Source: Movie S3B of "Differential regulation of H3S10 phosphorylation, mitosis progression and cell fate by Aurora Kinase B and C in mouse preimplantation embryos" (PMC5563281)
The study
The authors raise or lower the mitotic kinases AurkB and AurkC in part of the early mouse embryo by injecting mRNA or siRNA into one blastomere, and test what this does to cell division, to the pluripotency factor Oct4 and to cell fate.

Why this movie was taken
It follows Oct4 in the nucleus of a live 4-cell embryo, probably the AurkB-overexpression example. One blastomere of a late 2-cell embryo received mRNAs for Oct4-paGFP (green once photoactivated), H2B-mCherry (red, marks nuclei of the injected cell's daughters) and, if S3B, AurkB. At the 4-cell stage, nuclear regions were photoactivated with a 405 nm laser, then imaged by confocal z-series every 10 min. Fluorescence is overlaid on a grey transmitted-light view; red plus green looks yellow. Single panel; printed clock 0.715 to 230.702 min. Scale bar 20 µm.

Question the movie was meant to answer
How does the nuclear Oct4-paGFP signal behave over time after photoactivation when AurkB level is altered?

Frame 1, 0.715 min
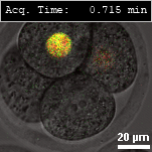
This is a living 4-cell mouse embryo inside its zona pellucida, with blastomeres still rounded and not compacted. Oct4, a transcription factor of the pluripotency network, moves between cytoplasm and nucleus and binds DNA there. Photoactivation turns it into a pulse-chase: only Oct4-paGFP that was in the nucleus at activation glows, while newly made protein stays dark. A later loss of signal could therefore reflect export, degradation or bleaching, whereas persistence would suggest retention, for instance on chromatin. In other work, slower Oct4 kinetics at this stage were linked to inner-cell-mass fate, and AurkB, best known for mitotic chromosome segregation, was reported to phosphorylate Oct4 in embryonic stem cells. The experiment asks whether altered AurkB changes Oct4 retention.

Just after activation, one injected blastomere holds abundant Oct4-paGFP together with H2B-mCherry in a round, sharply bounded nucleus about 16 µm across, with almost none in its cytoplasm. That shape and confinement indicate interphase with an intact envelope. Its probable sister shows only faint, blurred H2B and little Oct4, probably because its nucleus lies outside this focal plane. The two other blastomeres lack nuclear label, as expected for uninjected cells; one shows nucleolus-like bodies in unstained transmitted light, so it too appears to be in interphase.

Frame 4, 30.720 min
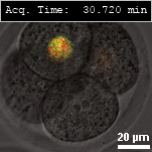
The labelled blastomere is still in interphase and has kept most of its photoactivated Oct4 in the nucleus for half an hour, but the pool is already falling. Oct4-paGFP slips by about a tenth over the first 20 min while H2B-mCherry holds steady, so loss begins before any visible focus change. By 30 min Oct4 is down by about a third, but H2B has also dimmed by nearly a fifth and the nuclear outline is slightly smaller and softer, so a focus shift explains part of that step. H2B, stably built into chromatin, serves as a rough reference, and against it Oct4 stands at about four-fifths of its starting level; bleaching could add to the drop.

The remaining loss would fit slow export or turnover of Oct4. The cytoplasm shows no clear gain, but exported protein would be diluted in its much larger volume, so export is not excluded. The nucleus stays round and H2B stays uncondensed, which argues against mitotic release. The uninjected neighbour also keeps its nucleolus-like bodies.

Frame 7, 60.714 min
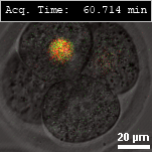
The labelled nucleus still holds much of its photoactivated Oct4 one hour after activation, in a blastomere that remains in interphase, but the slow loss continues. Oct4-paGFP holds its balance with H2B-mCherry from 30 to 50 min, then drops again at 60 min to about three-quarters of its starting level relative to H2B. The gradual pace suggests that Oct4 molecules that leave chromatin often rebind it, or that they leave the nucleus or are broken down only slowly. Total nuclear signal cannot separate bound from freely diffusing Oct4, nor show by itself that AurkB is responsible.

H2B still fills a round nucleus without condensed chromosomes, and the cytoplasm gains no clear Oct4 signal. The uninjected neighbour's nucleolus-like bodies fade, but nearby cell borders blur too, so focal drift is likelier than entry into mitosis. The blastomeres remain rounded and uncompacted.

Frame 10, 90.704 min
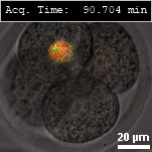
The labelled blastomere stays in interphase and still retains a substantial pool of photoactivated Oct4 in its nucleus after an hour and a half, though the pool keeps shrinking. Oct4-paGFP is nearly level against H2B-mCherry at 70 and 80 min, then steps down at 90 min to just under two-thirds of its starting balance, while H2B itself is as bright as 10 min before, so this drop is not a loss of focus. One frame cannot fix the size of the step, but it continues the fall seen over the first hour. Individual Oct4 molecules may still exchange quickly between chromatin and nucleoplasm, because rebinding within the same nucleus would leave the total unchanged.

H2B remains spread through a round nucleus of nearly constant size, with no condensed chromosomes, and the cytoplasm still shows no clear Oct4 gain. The uninjected neighbour's nucleolus-like bodies are distinct again, which supports the earlier reading that focal drift, not mitotic entry, made them fade. The probable sister's nuclear H2B has dimmed to roughly half since the start, so its nucleus is probably moving farther from the focal plane, and its Oct4 retention is hard to compare.

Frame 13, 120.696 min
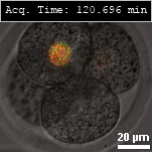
The labelled blastomere still holds much of its photoactivated Oct4 in the nucleus two hours after activation, and loss slows over this half hour. The balance of Oct4-paGFP to H2B-mCherry stays at the lower level reached at 90 min, a little over three-fifths of the start, so that drop was a lasting step and not a fluctuation. By 120 min both proteins look dimmer and the nuclear section slightly smaller. Selective export or degradation of Oct4 should have left H2B behind, so this joint change more likely reflects a different optical section, and contacts between blastomeres blur as another cell edge sharpens.

H2B remains uncondensed in a round nucleus, so an intact interphase envelope can still help confine Oct4, alongside any chromatin binding. A short pause therefore does not by itself show tighter DNA binding, and it cannot be credited to AurkB. The labelled cell is also shifting slowly over an uninjected neighbour: its nucleus has moved about 6 µm since the start, of which 2 to 3 µm is drift of the whole embryo. The blastomeres have not divided, and the blurred contacts are not evidence of compaction.

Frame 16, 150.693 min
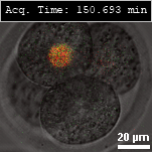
The labelled blastomere resumes its loss of photoactivated Oct4, although a clear nuclear pool remains after two and a half hours. Oct4-paGFP steps down against H2B-mCherry by 130 min and stays there through 150 min, at about half its starting balance, continuing the decline that began in the first half hour. The nucleus keeps nearly the same round outline, which makes a focus change a less complete explanation.

Slow export or degradation of Oct4 would fit, but faster bleaching of GFP than of mCherry could add to it. H2B-mCherry newly made from injected mRNA can become visible, whereas new Oct4-paGFP stays dark, but H2B has not brightened here and Oct4 itself is now below half its starting brightness, so a growing reference does not by itself explain the trend. The cytoplasm still shows no clear Oct4 gain.

H2B remains uncondensed, so the decline is not mitotic release. The uninjected neighbour's nucleolus-like bodies blur as its border with the injected cells sharpens, again suggesting focal drift, and the blastomeres remain rounded and undivided.

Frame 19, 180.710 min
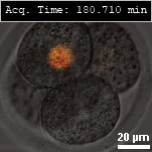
The labelled blastomere keeps a clear nuclear pool of photoactivated Oct4 three hours after activation, and that pool is still shrinking slowly. Oct4-paGFP drifts down against H2B-mCherry from 160 to 180 min and now stands a little below half its starting balance. H2B is at least as bright as at 150 min across a nucleus of nearly unchanged size, so a poorer optical section is an unlikely cause. Bleaching of GFP could still contribute.

Nothing suggests a sudden release: H2B remains uncondensed, the nucleus stays round, and the cytoplasm gains no clear Oct4. The probable sister shows a faint, scattered nuclear signal, too weak for a reliable comparison. Cell borders sharpen with focus, and the blastomeres remain undivided and uncompacted.

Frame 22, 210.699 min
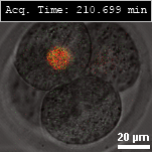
The labelled blastomere is still losing photoactivated Oct4 slowly, but it keeps a clear nuclear pool after three and a half hours. Oct4-paGFP slips against H2B-mCherry by 190 min and then holds through 200 and 210 min, at a little over two-fifths of its starting balance. H2B brightness barely changes over these frames and the nucleus keeps its size, so focus alone is an unlikely cause. Export or turnover of Oct4 would fit, with bleaching still a possible contributor.

The finest H2B speckle changes between frames like image noise, while the broader pattern of H2B-rich and H2B-poor areas partly persists, as expected for interphase chromatin and not for condensing chromosomes. With the nucleus round and no clear Oct4 gain in the cytoplasm, mitotic release has still not begun. The labelled cell's contact with its uninjected neighbour looks smoother, but focal drift could explain this, and both cells remain rounded, so compaction is not established.

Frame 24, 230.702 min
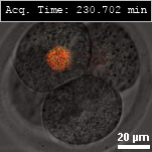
The labelled blastomere ends the movie in interphase, still holding a clear pool of photoactivated Oct4 almost four hours after activation. Oct4-paGFP and H2B-mCherry both dim at 220 min, and H2B then recovers strongly by 230 min in a sharper, round nucleus about as wide as at the start. That brief joint dip fits a passing focus change, not a burst of export. Oct4 ends at about a third of its starting brightness and under two-fifths of its starting balance with H2B, the result of gradual loss across the whole movie. In the paper's control embryo, imaged on the same 10 min schedule, nearly two-thirds remains at this time. If the laser settings matched, bleaching alone would not explain the loss here.

Chromatin rebinding and the intact envelope probably both slow the loss. The cytoplasm still gains no clear signal even though most of the nuclear pool has gone, which leans toward degradation over export of intact Oct4. One embryo of each kind cannot assign the faster fall to AurkB. The labelled cell's contact with its uninjected neighbour looks straighter, perhaps early flattening, but the labelled cell has also slid over its neighbours and focus has changed. No blastomere has divided.

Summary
Oct4 enters the nucleus, binds DNA and can leave again. Photoactivation marks only the Oct4-paGFP present at one moment, so later signal reports how long that pool persists. At 0.7 min, one injected blastomere held abundant activated Oct4 with H2B-mCherry in a round interphase nucleus. Relative to H2B, Oct4 fell to about 80% of its start by 30 min, 75% by 60 min, 62% by 90 to 120 min, 53% by 150 min, 48% by 180 min and 38% by 230.7 min. This is a gradual loss with small steps, without a lasting plateau. The brief joint dimming of both proteins at 120 and 220 min fits focus changes.

The nucleus stayed about 15 to 16 µm across with uncondensed H2B. The cytoplasm gained no measurable Oct4, although export of the whole lost pool in fluorescent form should have raised it slightly, so degradation is likelier than export alone. No blastomere divided in nearly four hours, and compaction was not established.

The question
In this blastomere, photoactivated Oct4 declines steadily but remains nuclear for almost four hours; the 0.7, 60.7, 150.7 and 230.7 min frames show the trend best. The apparent half-life is roughly 2 to 3 h, from Oct4 alone or corrected by H2B.

In the paper's control embryo (S3A by file order), about 65% of the Oct4 signal remains at 230 min, against about 31% here, or 64% against 38% relative to H2B. Loss is therefore faster in this embryo. That would fit work in embryonic stem cells, where AurkB phosphorylates Oct4 at serine 229 and releases it from chromatin in G2/M [PMC4798952]. However, each treatment shows one embryo: the siAurkC example loses Oct4 about as fast, while the AurkC-overexpression and siAurkB examples keep about 62 to 67% of their signal. Brightness in a displayed section also depends on focus, bleaching and display scaling. Replicate embryos, with decay measured over whole nuclei, would be needed to credit AurkB.

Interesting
The labelled nucleus shifts by about 8 to 9 µm toward an uninjected neighbour and its cell's lower edge moves with it. About 3 µm of this is drift of the whole embryo, leaving roughly 5 to 6 µm of movement relative to the zona; the cell slides over another uninjected neighbour, and its contact looks straighter by 230.7 min. This could be cell rearrangement, early adhesion or rolling inside the zona. Membrane-labelled 3D imaging, with and without E-cadherin blocking, would test this.

The probable sister's nuclear label is faint from the start and its H2B fades to about half, most likely because its nucleus leaves the focal plane. Its Oct4 nevertheless falls relative to its own H2B by about half, much as in the bright nucleus, so both sisters may be losing Oct4 at similar rates. The signal is weak and my confidence is low. Full z-stacks, with equal activation of both nuclei, would decide.

The decline has no convincing separate phases: the relative loss is similar in the first and second two hours. A single slow process could explain it, whereas freely mobile and chromatin-bound pools that did not exchange should give an early fast and later slow loss. Frequent 3D measurements, bleaching controls, and inhibitors of nuclear export or the proteasome would test it.

